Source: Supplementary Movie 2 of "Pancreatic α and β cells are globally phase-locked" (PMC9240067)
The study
The authors hold intact, isolated mouse pancreatic islets in a microfluidic chip at 37 °C, change the glucose in the perfusion, and record calcium in single α and β cells by spinning-disc confocal microscopy, to learn how the two cell types behave together.

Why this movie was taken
It records one living islet from a Glu-Cre+; GCaMP6f f/+; Ins2-RCaMP1.07 mouse in 10 mM glucose (label 10G). Green is GCaMP6f, a calcium sensor in α cells; red is RCaMP1.07, a calcium sensor in β cells. Both get brighter when calcium rises. Only about 9% of β cells carry the red sensor, so most β cells are not visible. The two channels are overlaid in a single panel. Frames are 3 s apart; the printed clock (read as min:s) runs from 00:00 to 05:00. How long the islet had already been in 10 mM glucose at 00:00 is not stated. Scale bar 50 µm. The words "Fast Oscillation" in the frame are the authors' own label for this recording.

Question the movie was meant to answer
How does calcium change over time in the α cells and in the β cells of an islet kept in high glucose, and how, if at all, do the signals of different cells relate to each other?

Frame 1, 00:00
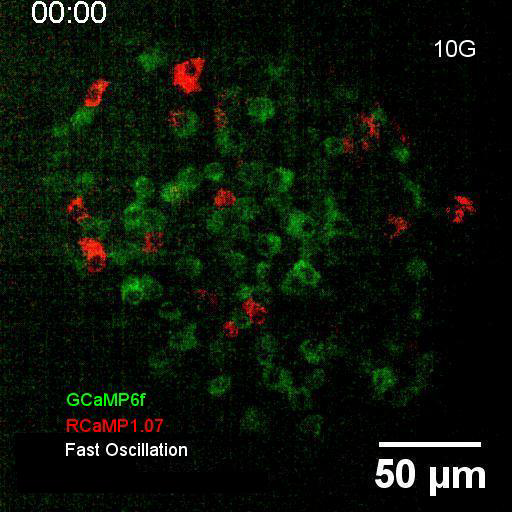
An intact mouse islet is a small electrically active organ in which α cells secrete glucagon and β cells secrete insulin. In β cells, glucose metabolism raises ATP, which closes KATP channels; the membrane depolarises, calcium enters through voltage-gated channels, and insulin is released. Other work shows that connexin-36 gap junctions let β cells oscillate together. α cells are also excitable but lack strong coupling of this kind. They receive paracrine signals, including inhibitory somatostatin from δ cells and insulin from β cells, while their glucagon raises β-cell cAMP. At 10 mM, glucose is above the usual β-cell threshold, so the recording tests whether β cells pulse together and whether α cells fall silent, fire independently or follow a β-cell rhythm.

At this instant, many α cells show moderate, uneven GCaMP6f signal, and about a dozen scattered β cells show RCaMP1.07, several strongly. Many cells have a dark centre, probably the nucleus, which excludes the sensor. The dark gaps are probably filled largely by unlabelled β cells. α cells lie throughout this plane, not only at its rim, so labelled β cells often have close α-cell neighbours. One frame cannot separate calcium level from sensor expression or focal depth, so active and resting cells cannot yet be told apart.

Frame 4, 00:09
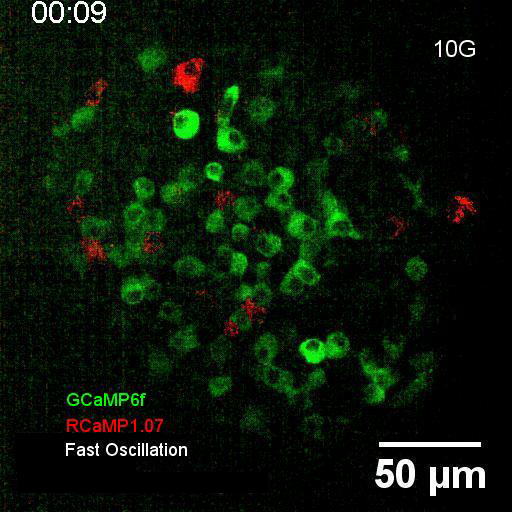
The β cells appear to be coming off a shared calcium pulse, just as many α cells begin to fire. RCaMP1.07 falls over 9 s in most labelled β cells, even those on opposite sides of the islet, as expected if gap-junction-coupled cells repolarise together and pump calcium out. One β cell near the top dims only slightly. An irregular bright clump at the far edge does not change; it has no clear cell outline and may not be a healthy β cell.

α cells start less uniformly: one in the lower islet brightens by 00:03 and its neighbour by 00:06, then GCaMP6f rises in many others by 00:09, very strongly in a few near the top. So α cells are not silenced at 10 mM glucose. Opposite changes in neighbouring cells argue against focus drift. One possibility is that δ cells, which are electrically coupled to β cells and inhibit α cells through somatostatin (PMC5767697), release less somatostatin as the β pulse ends, freeing α cells to fire. A single interval cannot show that this order repeats.

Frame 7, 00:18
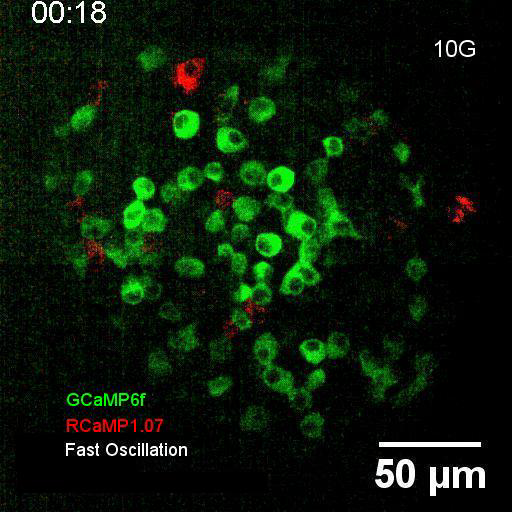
The α cells are now active across much of the islet while most labelled β cells sink further toward their resting calcium, which fits α firing in the trough between β pulses. The largest recruitment comes by 00:12, when GCaMP6f jumps in many central α cells. Others follow: a pair on the left strengthens through 00:15 and 00:18, and a small cell in the upper right lights up by 00:15.

Some early responders are already fading, including the elongated cell near the top and cells in the lower right cluster, while close neighbours stay bright. This staggered timing suggests that the α cells share a permissive signal, perhaps falling somatostatin, but that each fires according to its own excitability, without tight electrical coupling. GCaMP6f clears within seconds at most, so cells bright for 6–9 s probably have continuing calcium entry or repeated spikes.

The upper β cell has dimmed slightly with the others but keeps a high baseline, so it may share their rhythm weakly. The far-edge clump is unchanged. The next β pulse will test whether α activity then stops.

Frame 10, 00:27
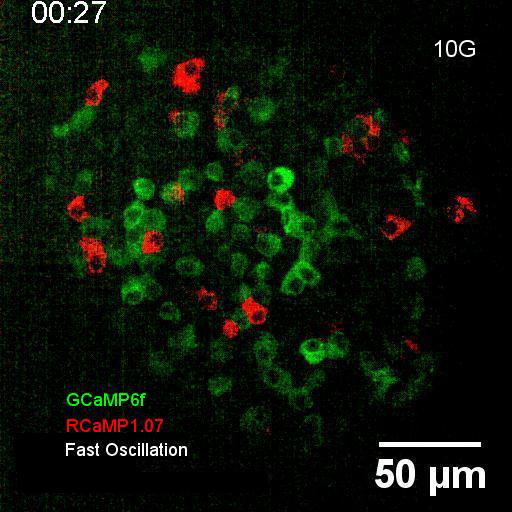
The β cells now fire their next pulse together. RCaMP1.07 begins to recover in several scattered cells by 00:24, then jumps by 00:27 in labelled cells on both sides and in the centre, up to about 200 µm apart. Such spread within about one frame is what gap-junction coupling would give, with voltage-gated calcium entry making the upstroke steep; 3 s sampling cannot reveal from one pulse which cell led. The upper β cell brightens with the rest, though from a high baseline, so it follows the rhythm weakly.

The α cells quieten, but their decline starts first: GCaMP6f is already falling in many by 00:21, before the β upstroke, and drops further at 00:27. So the visible β pulse cannot by itself have ended their firing. α bursts probably begin to end on their own, with somatostatin released during the β pulse perhaps deepening the fall.

The silence is uneven. A bright central α cell remains active, and the lower-islet pair briefly brightens again as β cells start to fire, one cell at 00:24 and its neighbour at 00:27, so the β upstroke does not shut every α cell at once.

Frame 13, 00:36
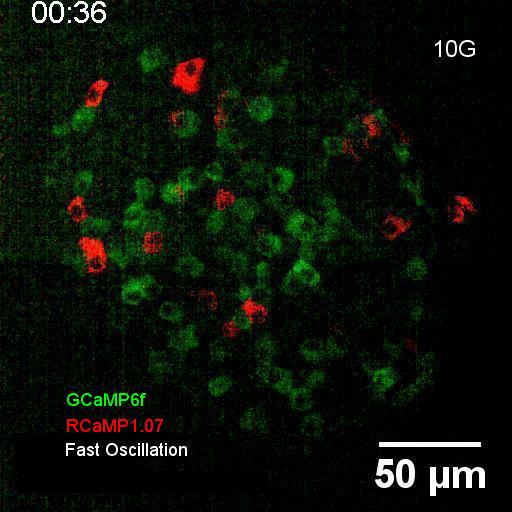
The β cells finish this pulse and begin to recover while the α cells stay quiet. RCaMP1.07 holds near its peak at 00:30, then falls by 00:33 and further by 00:36 in central, lower and right-hand β cells. The rise took about a frame, but the fall takes at least two, probably because channel opening is regenerative whereas clearance by pumps, and the sensor's own release of calcium, are slower. The left-edge pair and the upper β cell stay bright; having risen with the pulse, they are probably slower to recover rather than detached.

The last strongly active α cells now quieten too: the lower-islet cell drops by 00:30 and the bright central cell by 00:33, with no comparable new bursts elsewhere. Low α calcium through most of the β pulse fits somatostatin or another β-linked inhibitor prolonging the silence, though α cells simply recovering from their burst would look the same. If the earlier sequence repeats, α firing should resume soon as β calcium falls.

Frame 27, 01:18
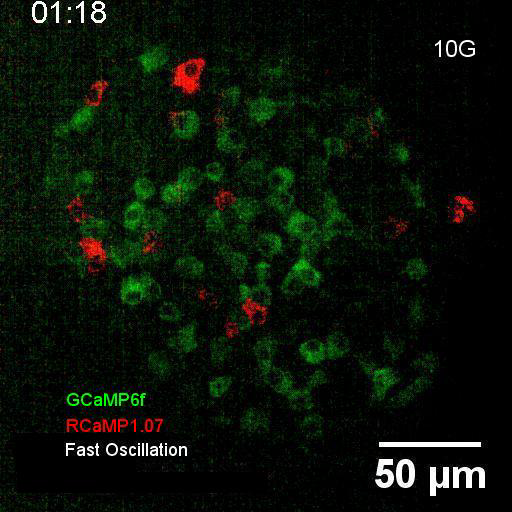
The islet completes one full cycle, so the alternation now looks like a repeating rhythm. The β cells empty of calcium first: RCaMP1.07 fades across the islet by 00:42 and is lowest around 00:51–00:57. The lower-islet α cell that fired first before is firing by 00:42, its neighbour by 00:45, and by 00:48 a strong GCaMP6f burst fills the centre. Many α cells are already fading at 00:57 while β calcium is still low, supporting a burst that partly ends itself. The β cells pulse together by 01:03, about 36 s after the previous upstroke, and are declining again by 01:18 with most α cells quiet.

About a third of the α rise remains at 01:03, and one lower-islet α cell brightens again at that moment. Almost all of this activity is gone by 01:09, which fits a β-linked inhibitor, perhaps somatostatin, ending what the bursts leave. Such inhibition would also have to wane before α cells fire again. Glucagon from the α burst might help prime the next β pulse; timing alone cannot give direction.

The upper β cell follows this pulse weakly; the far-edge clump still does not.

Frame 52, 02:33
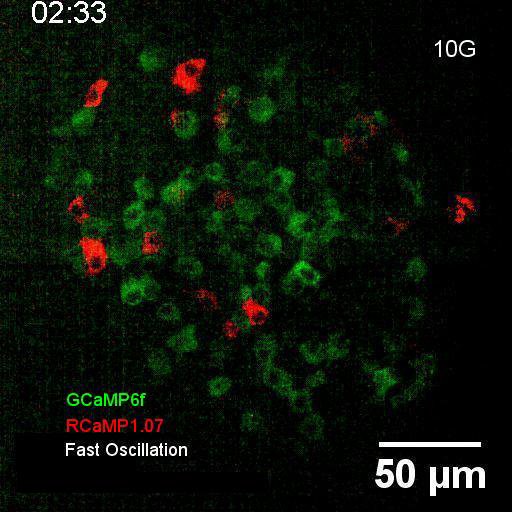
The islet runs through two more cycles in the same order, so the alternation is a sustained rhythm. The lower α pair fires by 01:21, the centre surges by 01:24 and slowly fades, and the β cells pulse by 01:45, about 42 s after their previous upstroke. β calcium drains by 02:00 as the lower α pair fires again; GCaMP6f surges across the centre by 02:06, and β cells begin to pulse at 02:24 and peak by 02:27–02:30. Most of the wait before each β pulse falls after the α peak: at 01:36–01:39 both cell types are declining or low, as expected if α bursts limit themselves.

α cells share a window rather than an exact moment: a left-central cell joins by 02:12 as others fade, and an upper α cell stays bright until 02:24 and quietens by 02:30.

The β pulse is not perfectly simultaneous. At 02:24 central and lower β cells are well into their rise while right-edge cells lag by about 3 s, consistent with a wave crossing gap junctions; in pancreatic slices such waves travel at tens of µm per second (PMC3855743). Right-edge β cells now reach only about a third of their first peak, whereas left-edge cells keep theirs, through weaker recruitment or a small change of focal depth.

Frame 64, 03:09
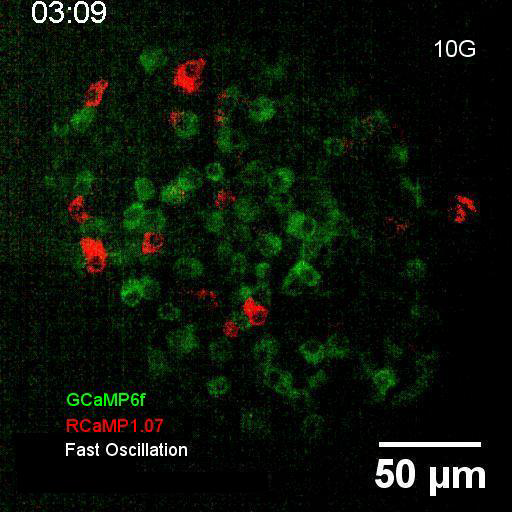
The islet runs through one more complete cycle, with the order intact: β decline, α burst, β pulse. β calcium drains by 02:45 and is lowest around 02:54, then RCaMP1.07 starts up in central and lower β cells at 02:57 and jumps across the islet by 03:00, about 36 s after the 02:24 upstroke.

The α cells again take turns. The lower-islet pair fires by 02:42 and a cell touching a lower β cell by 02:45; they are fading by 02:51, when GCaMP6f is near its peak across the centre. Lower cells leading again suggests that certain α cells are more excitable or lose inhibition sooner. Most α cells are fading by 02:57, as the β upstroke only begins, again favouring bursts that largely end themselves.

A few α cells do the opposite. One left-central cell and a lower-islet cell brighten again at 03:00, just as β calcium jumps, and then quieten by 03:09. β activity therefore does not silence α cells instantly; a brief shared excitatory signal may reach some α cells at the β upstroke, while somatostatin may need seconds to be released and act.

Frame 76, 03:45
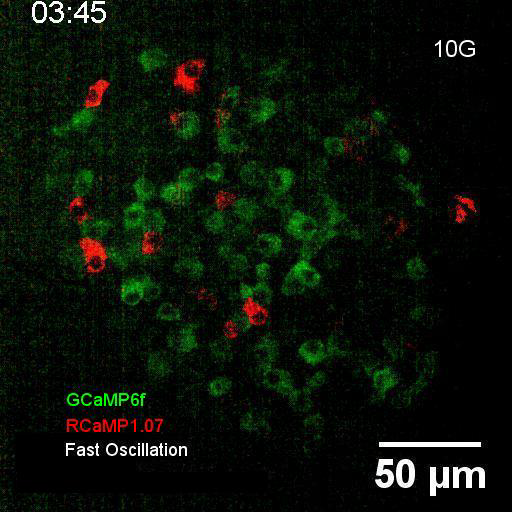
The islet completes another cycle, ending with β cells past their peak and α cells quiet. RCaMP1.07 sinks across the islet by 03:21, stays low through 03:33, starts up in central and lower β cells at 03:36 and has recovered on both sides by 03:39, about 38 s after the previous upstroke. That is close to the last interval, so the rhythm is fairly regular.

One lower-islet α cell fires first again, by 03:15, before β calcium has fully drained. The α cell touching the lower β cell follows by 03:18, still ahead of most central cells, which surge by 03:21. The same few lower cells therefore lead repeatedly, as if they were more excitable or released from inhibition sooner. The α population has lost more than half of its rise by 03:33, with β calcium still low, again favouring self-limiting bursts.

A small upper α cell and a central one brighten at 03:39, during the β upstroke; both are quiet by 03:45. Any β-linked inhibition, probably somatostatin, therefore acts within seconds rather than at once, and biases α timing rather than strictly gating it.

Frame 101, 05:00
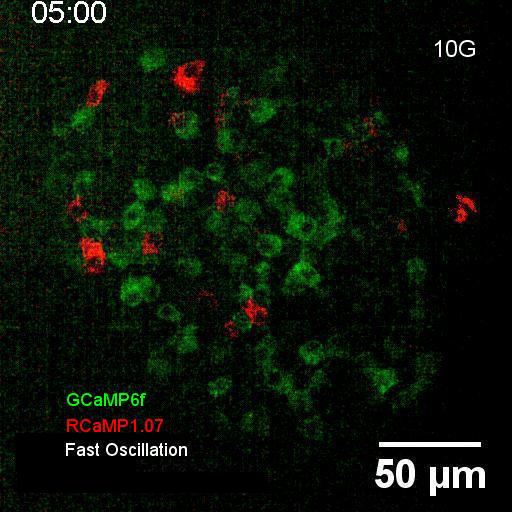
The islet ends the recording still in the same alternation, after two more cycles. The lower α cell leads by 03:51, the centre surges by 04:00, and β cells pulse by 04:12, about 34 s after the 03:39 upstroke. Here the two phases overlap most: nearly half of the α rise remains at 04:12, and a left-central pair stays bright at 04:15, yet almost all α cells are quiet by 04:21. RCaMP1.07 sinks again by 04:30, stays low through 04:42 and jumps across the islet by 04:51, about 38 s after the last upstroke; β cells are declining at 05:00.

The lower cell also leads the last α burst, but by 04:30 the elongated upper cell, a left-central cell and the cell touching the lower β cell are early too. The centre surges at 04:33–04:36 and mostly fades by 04:48, with stragglers quiet by 05:00.

β cells therefore behave as one coupled unit, while α cells keep individual timing within a recurring phase. Fading somatostatin could open this window, with α bursts partly self-ending and glucagon perhaps priming β cells, but calcium timing alone cannot prove either link. The far-edge clump never visibly joined.

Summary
In 10 mM glucose, the islet's two hormone cell types take turns. β cells, depolarised by glucose metabolism, pulsed together eight times: RCaMP1.07 jumped across the islet at 00:27, 01:03, 01:45, 02:24, 03:00, 03:39, 04:12 and 04:51, 34–42 s apart. Spread within a frame or two, often with central and lower cells slightly ahead of the right edge, fits gap-junction coupling. α cells were not silenced. They burst eight times, reaching half-peak near 00:10, 00:46, 01:22, 02:04, 02:46, 03:19, 03:58 and 04:32, mostly while β calcium was low.

The two delays differ. α onset followed the previous β upstroke by an almost fixed 21 s (20–22 s), whereas the next β upstroke followed α onset by 13–21 s, and this second wait accounted for nearly all the change in period. α calcium usually lost more than half its rise before β cells fired, so bursts probably end partly by themselves; what remained vanished within about 6–9 s of the β upstroke. Somatostatin released with each β pulse could hold α cells down and, as it fades, open the next window: β cells excite δ cells through gap junctions and somatostatin inhibits α cells (PMC5767697). Glucagon might prime β cells in return. Neither link was tested here.

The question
Calcium oscillated in both cell types with the same period, about 37–38 s, in nearly opposite phase. Labelled β cells rose almost together. α cells shared a firing phase, but individual cells led, lagged or lingered.

The movie answers the descriptive question clearly for this islet. Antiphase α and β calcium has also been reported in pancreatic slices, with δ cells inverse to α cells (PMC13655181).

It answers how the cells influence each other only partly. A fixed β-to-α delay is what one would expect if each β pulse, directly or through δ cells, times the next α burst; α bursts triggering β pulses would rather predict a fixed α-to-β delay. This favours α following β but is not proof, since the sample is one islet, seven intervals and 3 s frames, and most β cells and all δ cells are unseen.

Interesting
1. One lower-islet α cell led most of the α population in all eight bursts, by about 3–8 s, often before β calcium had fully drained; its neighbour was usually next. It may be more excitable or receive less somatostatin. Confident of the order, unsure of the cause. Repeat with somatostatin receptors blocked and see whether the lead disappears.

2. Most α bursts begin to fade before β cells fire. In a slowly oscillating islet from the same study, α bursts ended about 80 s before the next β pulse, so a β upstroke is not needed to end them and low β calcium is not enough to sustain them. Channel inactivation, calcium-activated potassium current or early δ-cell activity could explain this. Confident of the order, unsure of the cause. Add a δ-cell calcium sensor, or silence β cells optogenetically and see whether bursts still end.

3. A few α cells, including a lower-islet one in every cycle, brightened briefly at the β upstroke before falling silent. A transient excitatory signal may precede inhibition. Moderately sure, as each rise lasts only a frame or two. Image faster with a δ-cell sensor.

4. A bright clump at the far edge never followed the rhythm. It has an irregular outline, and in this islet's longer recording it brightened slowly in 3 mM glucose before β cells responded, so it is probably a damaged cell or debris rather than a calcium-active β cell. A viability stain would decide.

